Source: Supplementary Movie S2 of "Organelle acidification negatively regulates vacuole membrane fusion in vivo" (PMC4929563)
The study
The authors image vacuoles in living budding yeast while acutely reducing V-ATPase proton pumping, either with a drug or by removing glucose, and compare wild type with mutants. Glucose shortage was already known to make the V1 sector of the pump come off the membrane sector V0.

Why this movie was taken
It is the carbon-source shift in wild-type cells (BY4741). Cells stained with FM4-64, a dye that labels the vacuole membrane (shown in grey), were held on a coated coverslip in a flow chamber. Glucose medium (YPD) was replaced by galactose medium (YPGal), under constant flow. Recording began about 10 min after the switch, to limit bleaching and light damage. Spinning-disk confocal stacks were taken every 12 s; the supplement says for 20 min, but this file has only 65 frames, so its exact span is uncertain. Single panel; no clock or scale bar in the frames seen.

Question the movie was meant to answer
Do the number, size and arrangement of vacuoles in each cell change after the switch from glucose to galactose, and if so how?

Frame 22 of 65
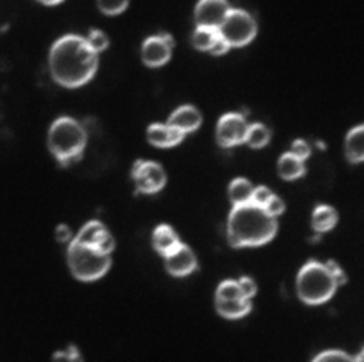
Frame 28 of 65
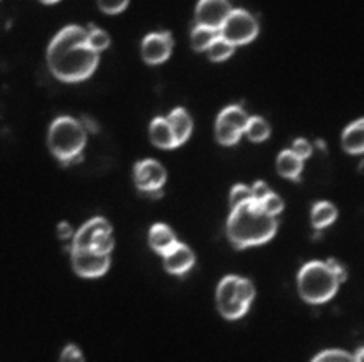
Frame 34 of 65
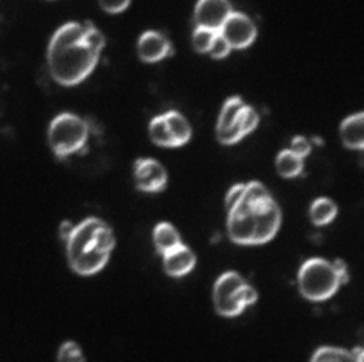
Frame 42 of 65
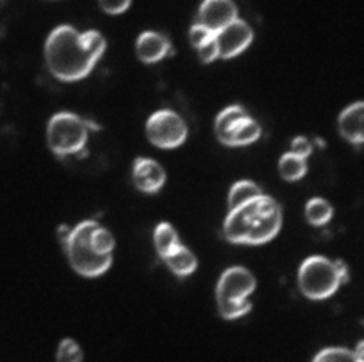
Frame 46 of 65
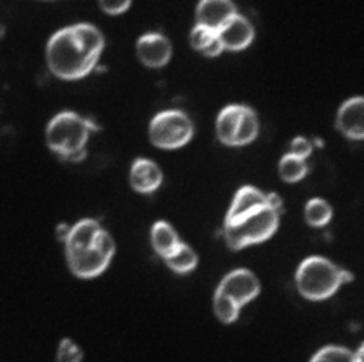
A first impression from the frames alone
Several vacuoles go through a slack, indented phase and then round up; in at least one the slackness precedes visible fusion. Seen: the large vacuole flattens and gains a corner from about frame 21, while all three neighbours are still docked. The upper-left and lowest central vacuoles fold or indent between about frames 28 and 46; all three are smoother by frames 57-65. Inference: surplus membrane from fusion cannot easily explain slackness before merger, so vacuoles may lose water or solute volume after the carbon shift. Slack membrane could then flatten contacts and favour fusion. Rounding later would mean volume regain or removal of surplus membrane into the lumen. Earlier unseen fusion, including the frame 5 event, is an alternative source of slack.

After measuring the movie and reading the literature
Yeast vacuole dents are not specific to galactose
Three yeast vacuoles became dented or pointed after the switch to galactose, in only one of them clearly before a visible merger, and similar misshapen vacuoles appeared in all four cells examined closely in constant glucose, so the movie gives no good reason to think that the switch made vacuoles lose water before fusing.

Fusing vacuoles gain spare membrane at merger. The first reader saw slack vacuoles, in one case before visible merger, and proposed that the galactose shift removes volume and so favours fusion.

What cannot be tested comes first: these are 2D projections, with one movie per condition and no osmotic control or second label. Volume, tension and cause are untested.

The shapes are real in 3 of 3 named vacuoles, but precede visible merger clearly in only 1. The large vacuole is round at its free edge at frames 15-20, forms a lower-left corner at 21-24, recovers at 25-26, deforms at 28-31, and rearranges with its neighbours at 33-34. The corner is also seen at 3-4 and 44-46. These are four reversible episodes, not one progressive slack phase; two precede a rearrangement within five frames. The lowest vacuole is waisted by frames 9-13 and becomes a kidney after its neighbour merges or is engulfed. The upper-left folds where a small neighbour overlaps and merges. Late rounding is overstated: the large body remains split by a bright plate.

One measurement favours deflation. The large vacuole's projected lumen falls about 15-20% before frame 33. Contact membrane spreads across it then, and the same measure falls in a round vacuole whose radius is constant, so I give it little weight. The lower-right vacuole grows from radius 16.5 to 18.4 px, against field-wide shrinkage; loss from single vacuoles is not excluded.

The glucose control argues against a carbon-shift cause. Misshapen vacuoles appear in 4 of 4 cells viewed closely. Outline change exceeds 0.10 per frame in 7 of 7 tracked glucose cells and 4 of 11 galactose cells, or 7 of 12 after noise is added. Control cells have more, smaller vacuoles, so this does not show that glucose deforms vacuoles more; it shows that deformation does not need galactose.

The source paper reports fusion, pH and vacuole counts, and its Fig. 4C has a bean-shaped vacuole in glucose. Opened literature links luminal volume loss to fission and hypertonic stress to inhibited fusion, opposite to the proposal, and shows that fusion internalises boundary membrane.

I conclude that ordinary shape change and fusion geometry explain this best. A tether or collision at the recurring corner is an inference. What remains new is a timing note on one vacuole, of low interest.

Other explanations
1. Water or solute loss after the shift slackens membranes and promotes fusion (about 10%). For: deformation before the 33-34 merger in 1 of 3; lumen drop. Against: complete relaxation at 25-26; wide-arc fitted radius 25-27 px at frames 9-32; the lower-right vacuole grows smoothly from radius 16.5 to 18.4 px with clean fits (SD 0.43-0.76), so shrinkage is not field-wide; misshapen vacuoles in glucose. Not excluded: loss confined to single vacuoles.
2. Surplus membrane from earlier fusion, seen or unseen (about 35% as a contributor, inside the best explanation). For: 2 of 3 vacuoles deform around merger or overlap. Against: the large vacuole rounds at 9-20 before deforming again.
3. Tether or collision at the lower-left (about 35% for that corner, not exclusive). For: same angle in repeated episodes; moving FM4-64 spot near that edge at some frames. Against: no second label.
4. Projection, rotation or focus, such as a small vacuole under the edge (about 15%). For: dim corner at 22-23; images look like projections. Against: deformation is smooth over several frames and the bottom edge flattens with it.

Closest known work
Nearest opened: PMC4929563 (source): same movie and fusion; shape before fusion not analysed. PMC9282455 (opened): luminal volume decrease is needed for fission and hypertonic stress inhibits fusion; same variable, opposite direction to the proposal. PMC6299085 (opened): fusion at the vertex ring internalises boundary membrane; a known way to put membrane in the lumen, but does not address slackness. PMC3562189 (opened by keyword, no matching passage). PMC5805771 and PMC10533490 (abstracts only): heat-induced vacuole invaginations. Left as new: only the timing description of reversible corners in one vacuole.

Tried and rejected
Polar membrane tracing (wrong centres; too stiff) rejected on overlay. Lumen segmentation at thresholds 100-125 leaked; 60-80 ran for the large vacuole but proved an unreliable size measure. First lower-right and upper-left radius fits were partly off-centre or had a fixed centre; the lower-right was redone with overlays and the upper-left enlargement is no longer claimed. Pooled silhouette comparison depends on threshold: the difference narrows at threshold 75 (0.120 galactose, 0.187 glucose), so it was replaced by per-cell counts with added noise. Saturation, drift and repeated frames excluded. Searches showed no title or abstract reporting slackening before fusion after glucose loss; the search covers open papers only.

